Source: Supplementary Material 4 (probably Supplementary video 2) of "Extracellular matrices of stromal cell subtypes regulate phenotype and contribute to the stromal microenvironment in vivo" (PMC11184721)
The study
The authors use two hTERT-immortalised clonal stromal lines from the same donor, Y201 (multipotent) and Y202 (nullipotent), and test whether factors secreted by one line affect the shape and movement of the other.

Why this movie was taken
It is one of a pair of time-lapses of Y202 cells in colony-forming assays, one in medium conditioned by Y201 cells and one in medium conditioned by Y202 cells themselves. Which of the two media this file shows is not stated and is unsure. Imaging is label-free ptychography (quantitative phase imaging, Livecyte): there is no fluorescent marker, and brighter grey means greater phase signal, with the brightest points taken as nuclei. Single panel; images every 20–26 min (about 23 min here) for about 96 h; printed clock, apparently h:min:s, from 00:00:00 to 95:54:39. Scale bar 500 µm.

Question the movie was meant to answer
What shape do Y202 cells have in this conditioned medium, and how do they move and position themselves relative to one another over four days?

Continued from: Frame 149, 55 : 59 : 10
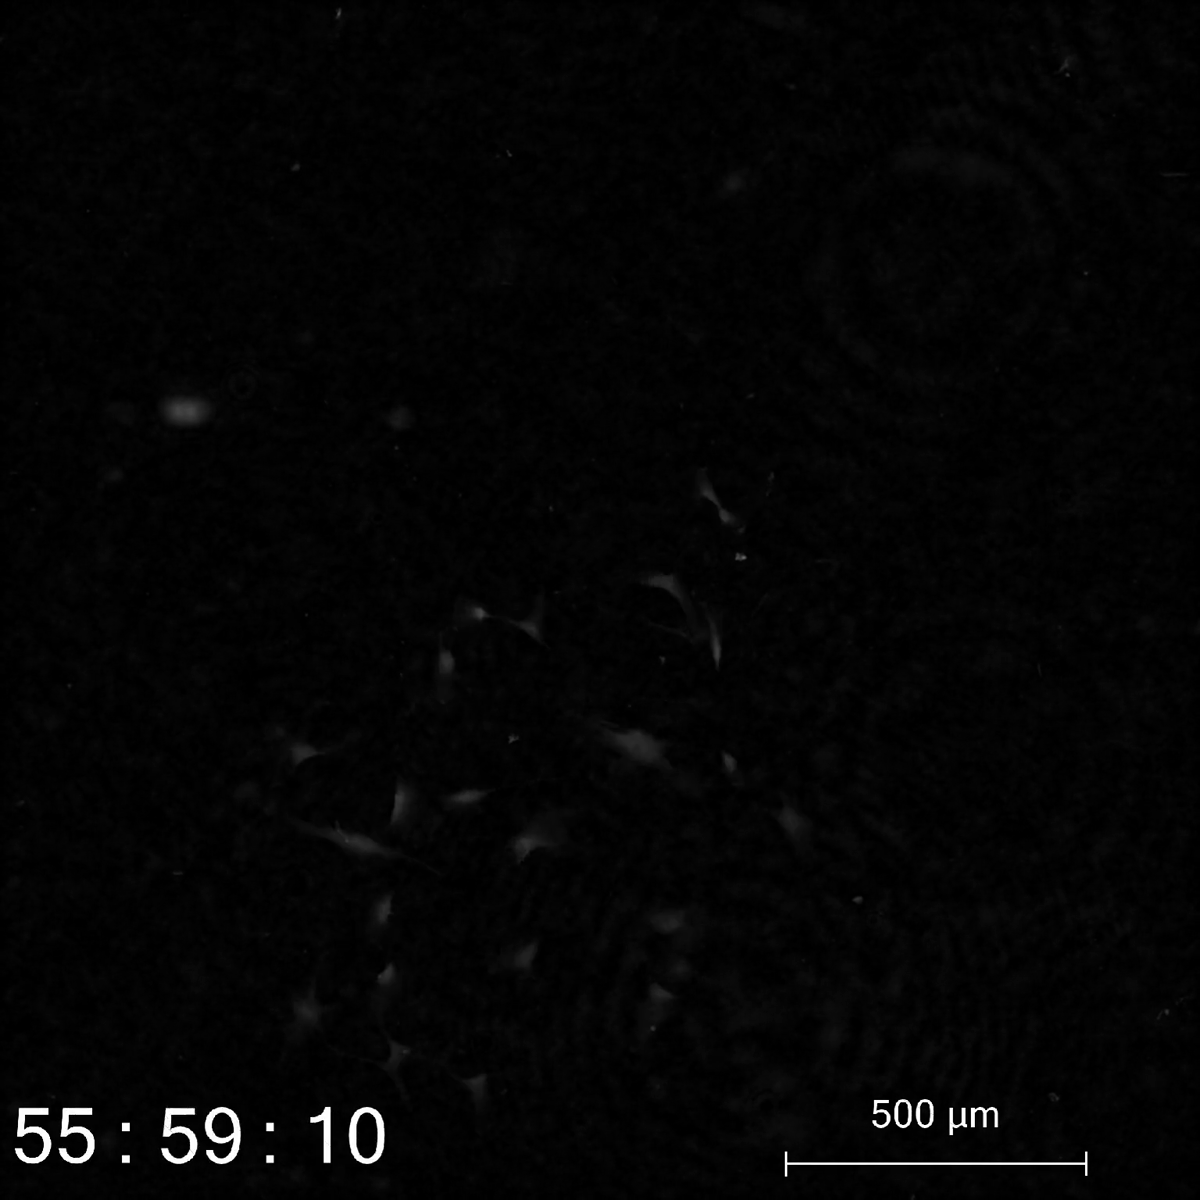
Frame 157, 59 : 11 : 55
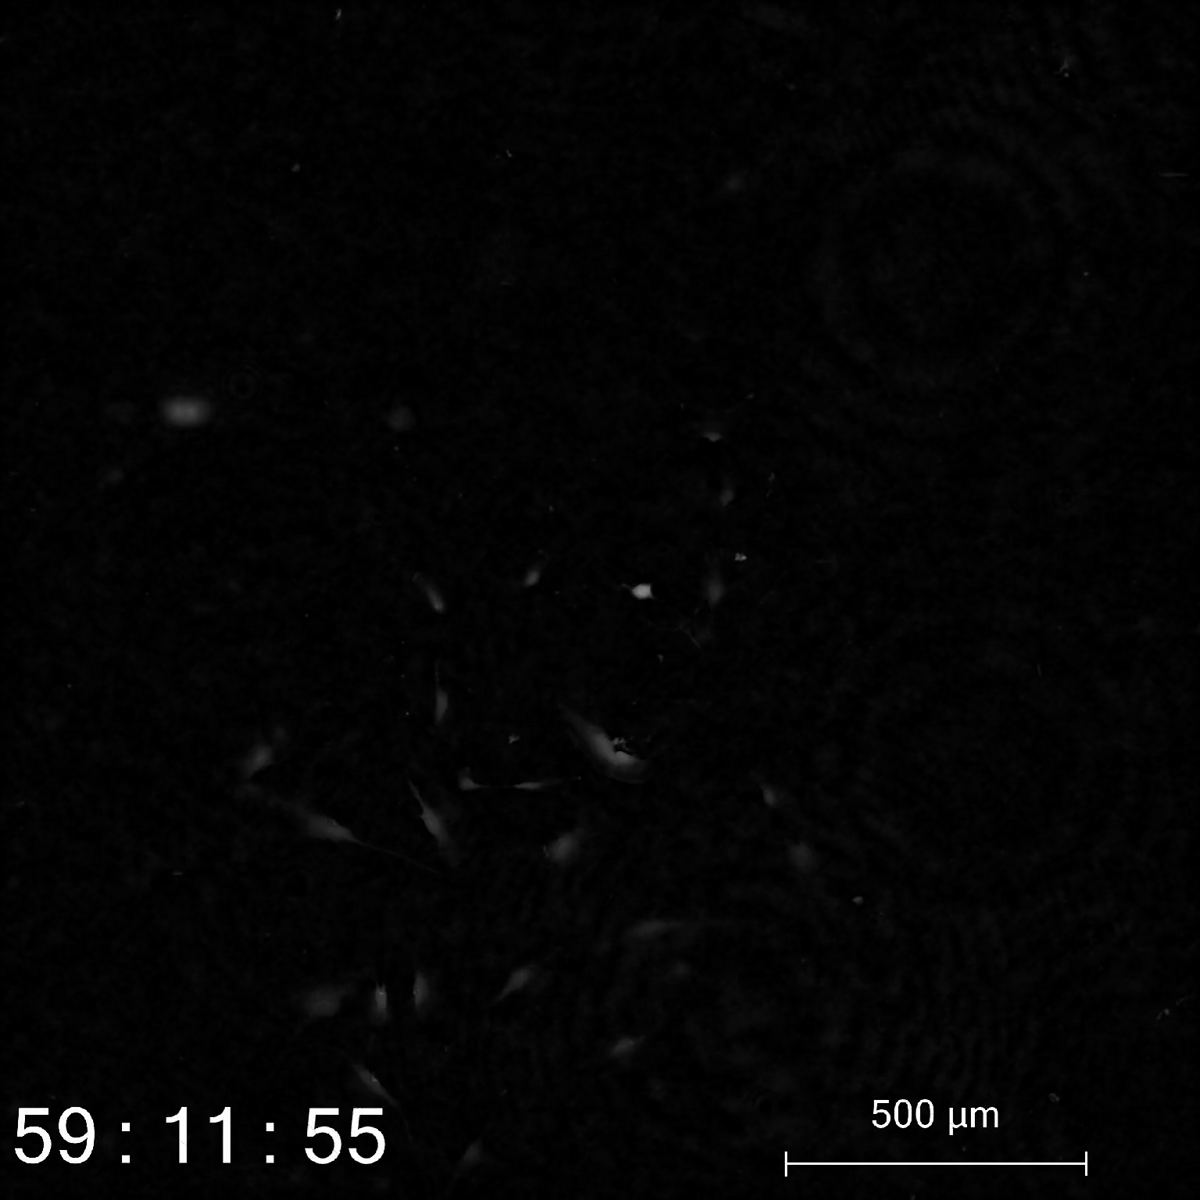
The Y202 colony gains one clear cell, while its broadest member appears to attempt division without separating. That central cell, previously spread and nearly still, rounds up by 57:21, keeping a long process as an anchor, and is a dense sphere until about 58:17. By 59:11 it has respread where it was, with no second body and nearly 90% of its rounded phase signal, so little mass can have left with a hidden daughter. This is the second such rounding of this founder, about 23 h after the first, which fits a cell cycle. It also carries about three times the phase signal of the cells rounding to divide around now. Repeated failed cytokinesis, leaving a binucleate or polyploid cell, is therefore the likelier reading; non-mitotic retraction remains possible.

The small spindle beside it divides normally: a doublet at 57:49, then by 58:44 two thin daughters elongating in line, still linked by a fine strand. An upper cell is compact and dense at 59:11, probably entering mitosis. About 24 bodies are now resolved.

The upper-left pair has lost its strand and lies about 165 µm apart, and the lowest daughters now lie about 200 µm apart. Yet two lower-left cells draw together beside a third, so local crowding is tolerated and strict mutual avoidance is unlikely.

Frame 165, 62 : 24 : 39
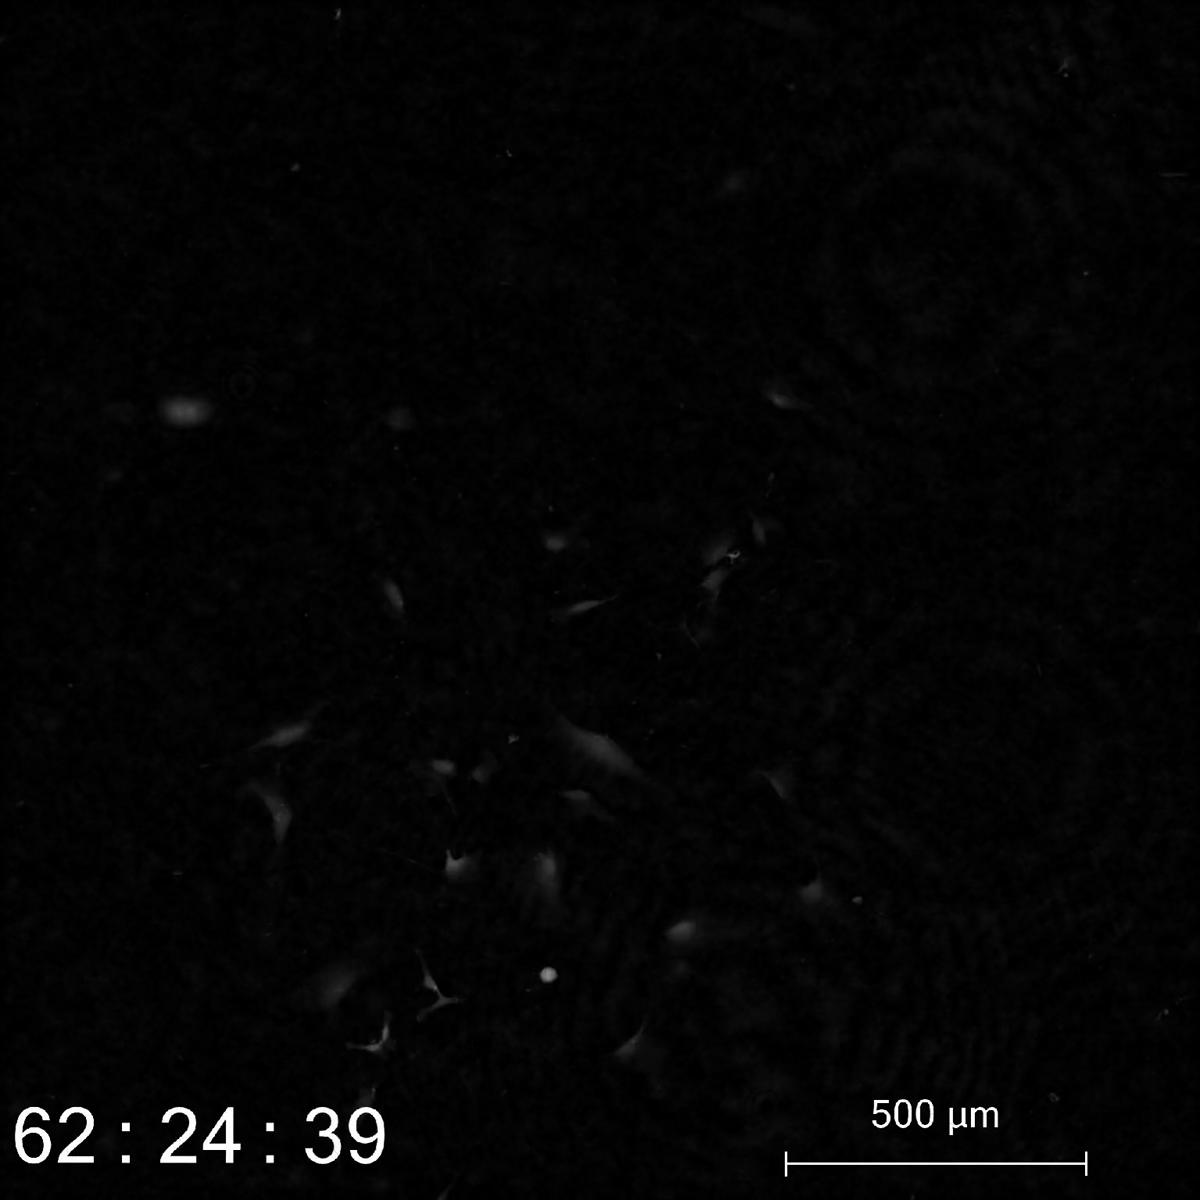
The Y202 colony completes two divisions and probably a third, reaching about 27 bodies, and one more cell is in mitosis. The dense upper cell is a doublet at 59:39, its daughters stretch apart on a fine strand by 60:06, and after the strand is lost one stays behind while the other moves right to join two cells there. Sisters therefore separate, yet can still cluster with other cells.

Three cells in the lower group enter mitosis within an hour of one another. The lower-left one is a small sphere at 61:29, a doublet at 61:57 and two slender daughters now. Its neighbour is a compact, dense body at 61:57 and three-armed across a narrow waist 27 minutes later, probably two daughters respreading before they part. A third rounds into a smooth, dense sphere by 62:24.

The broad central cell has respread as a single body with no sister emerging, so overlapping daughters are unlikely; nuclear number is unresolved. Above the lower group, a cell crawls down, drawing out a tail that is nearly gone by 62:24. The lowest cell is reaching the field's edge, so later counts may miss cells.

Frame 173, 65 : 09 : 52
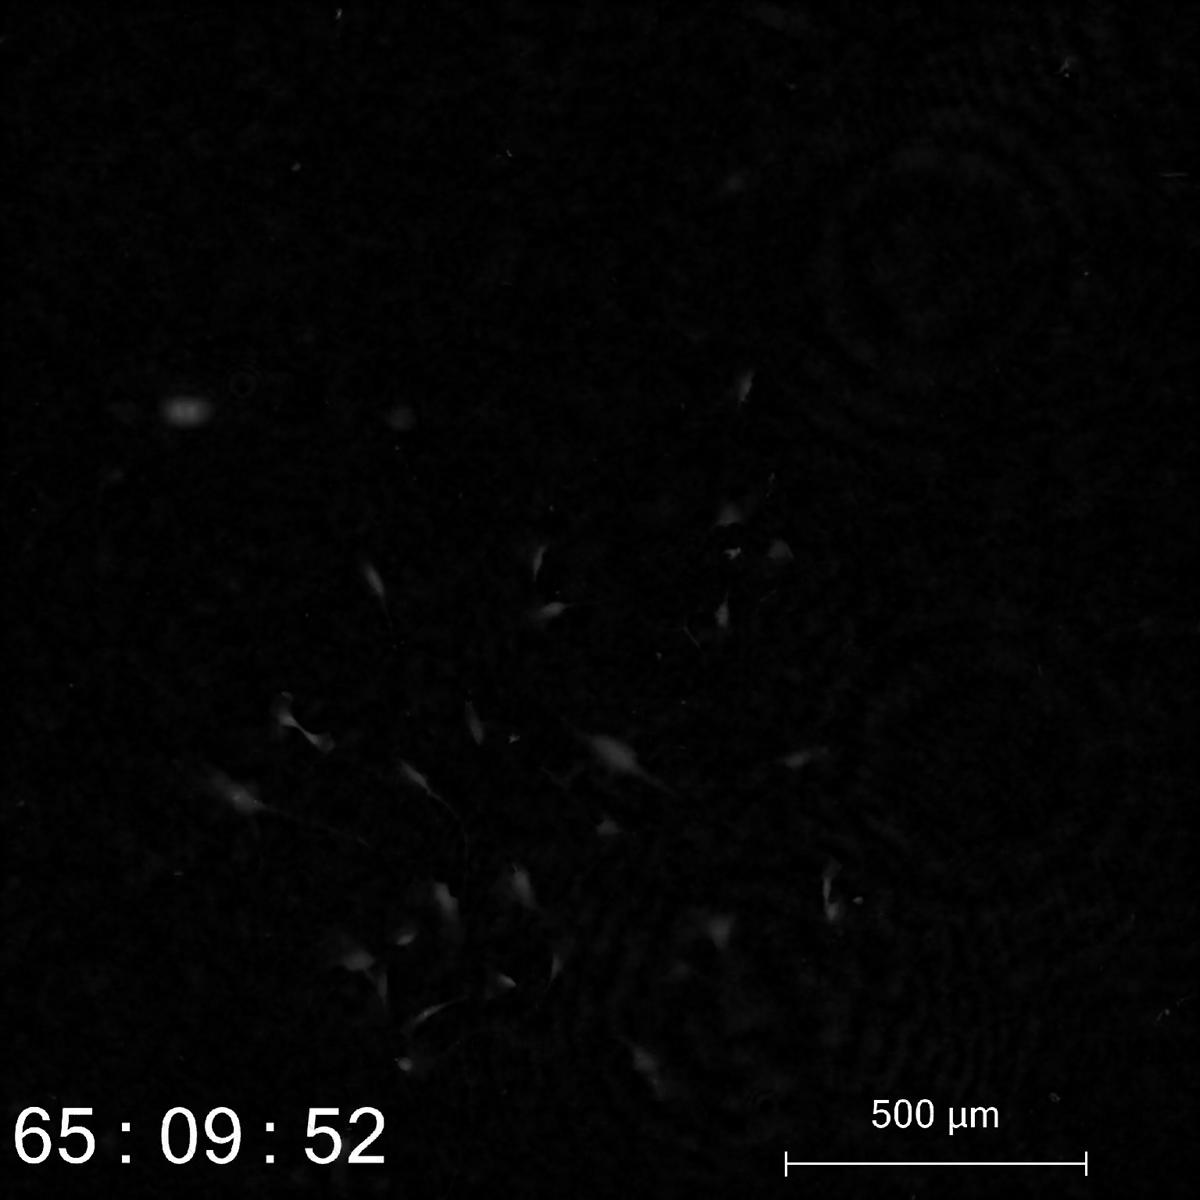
The Y202 colony enters another cluster of divisions, rising from about 27 bodies to 29, with one member lost from view at the lower edge. The dense lower sphere was mitotic: it is two joined bodies by 62:52, and its daughters now lie about 95 µm apart. The three-armed neighbour is two cells by 63:19, which supports early respreading after division. A left-hand cell rounds at 63:47 while keeping a process, is an elongating dense body at 64:14 and is now two respreading bodies joined by a narrow bridge, probably late cytokinesis. A right-hand cell follows similar timing, but its daughters remain less clearly separated.

Non-dividing cells stay mobile. The long left-hand cell moves outward, trailing a process over 200 µm long toward the colony, and a central spindle keeps a fine tail for nearly two hours; rear adhesions probably release slowly. The upper trio spreads apart again, so its clustering was transient. The broad central cell remains single, still consistent with failed cytokinesis.

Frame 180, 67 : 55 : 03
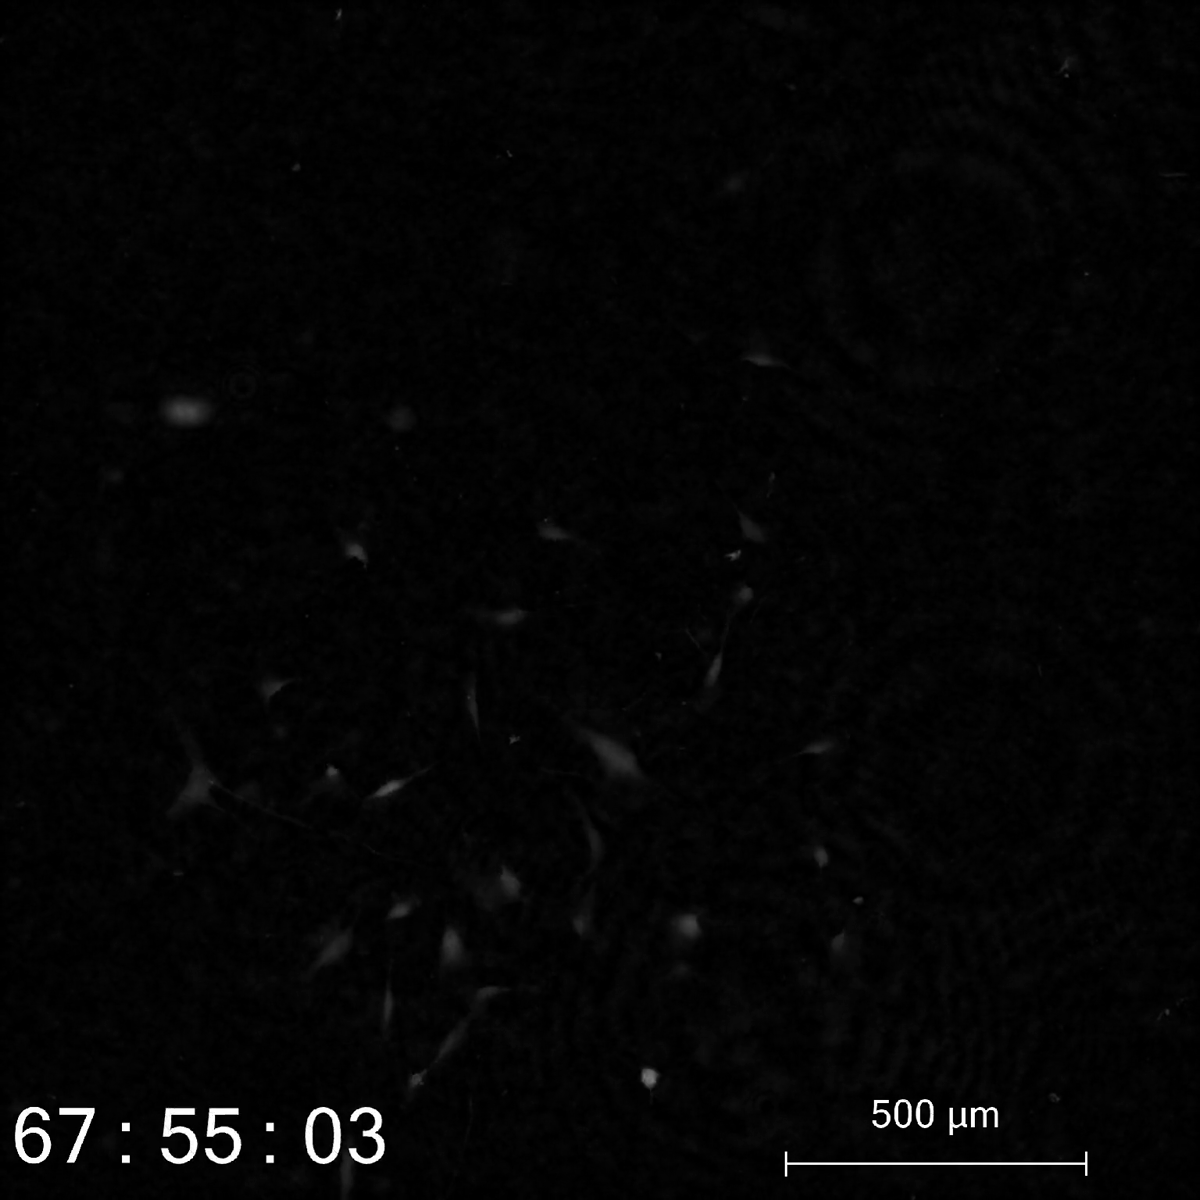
The Y202 colony is between division bursts: its new daughters finish separating, and just one or two cells approach the next mitosis. The left-hand sisters lose their bridge between 65:37 and 66:04 and are now about 180 µm apart, consistent with late cytokinesis completed by crawling in opposite directions. The right-hand sisters, uncertain before, are now clearly two, about 150 µm apart. No new division is visible, and the count stays near 28, plus an elongated cell back at the lower edge, so that cell probably left rather than died.

The lower-right cell is still spread at 67:27 but a small, intensely dense sphere by 67:55, probably entering mitosis. Its neighbour above has become compact and denser more gradually, so mitosis or retraction is possible.

The far-left cell crawls outward about 70 µm and becomes three-armed, yet its long tail persists, showing unusually slow rear release. The upper-left cell has lost its tail and compacted. The broad central cell remains single and hardly moves.

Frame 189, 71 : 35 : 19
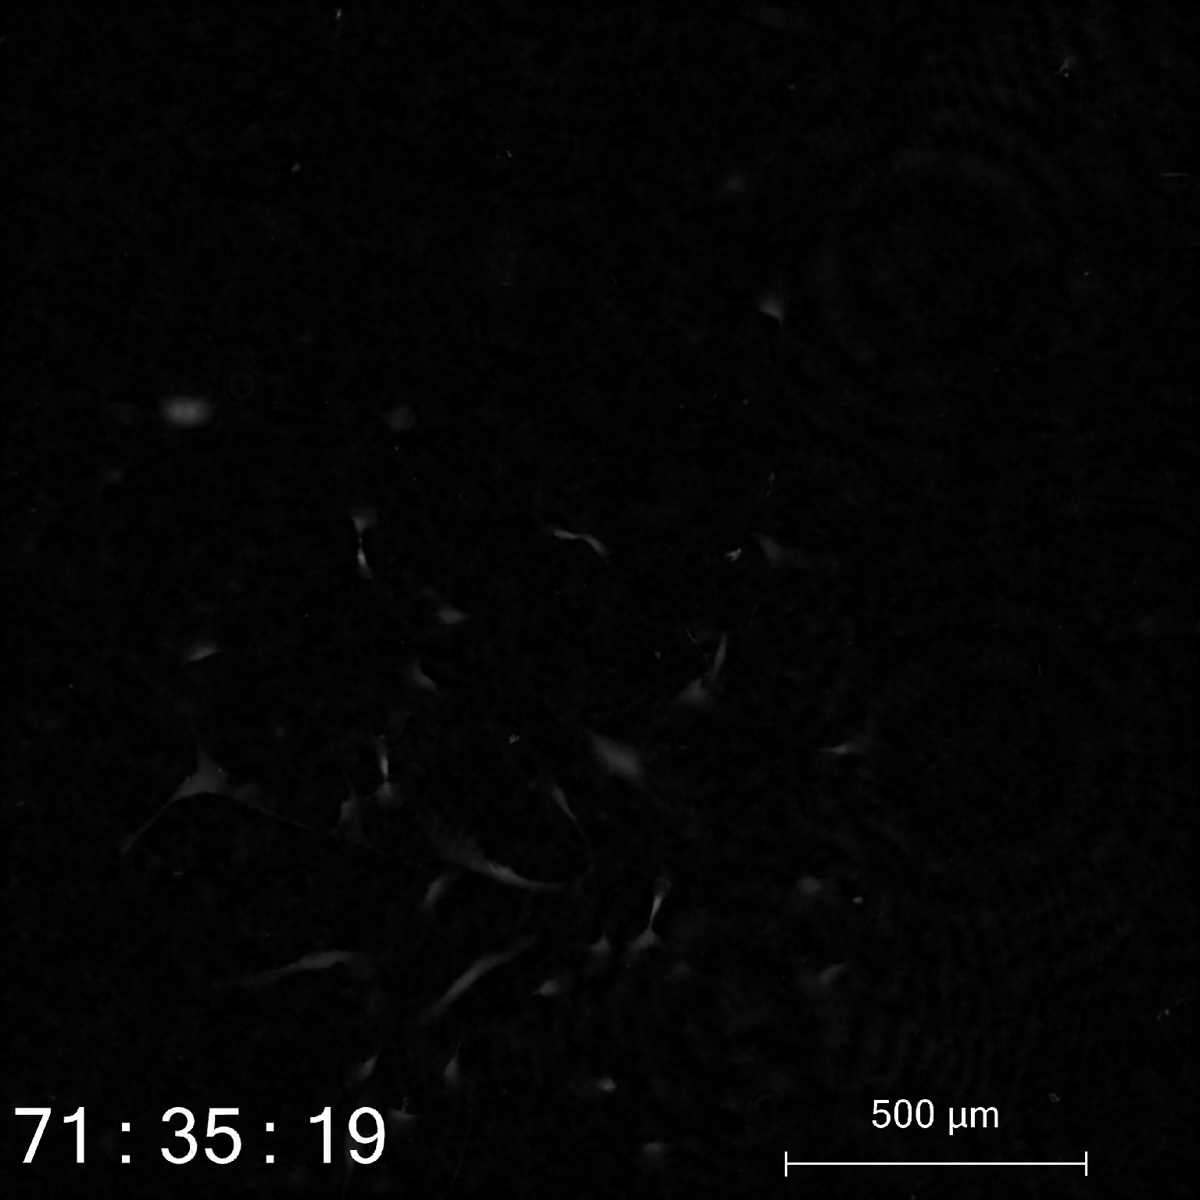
The Y202 colony goes through five divisions in under four hours, rising from about 29 cells to 34. The dense lower-right sphere was mitotic: its daughters pull apart from 68:22 and finish about 140 µm apart. Its neighbour above respreads before rounding fully at 70:40, so its earlier compaction was retraction. It is a doublet at 71:07 and an elongated pair by 71:35.

A left-central spindle shows the sequence best. It rounds by 69:17 while keeping a process, is a full sphere at 69:45, and is two bodies by 70:40. The upper-left cell is a doublet at 70:40, and its daughters now stretch in line across a narrow neck, probably late cytokinesis. An upper spindle is a tight, dense doublet at 71:07 and a curved double body by 71:35. Such clustering this late suggests that groups of cells still share cycle timing.

Three non-dividing lower cells lengthen to over 200 µm, so elongation here is not just a post-division shape. The uppermost cell moves outward at about 25 µm/h, while the broad central cell stays single and nearly still.

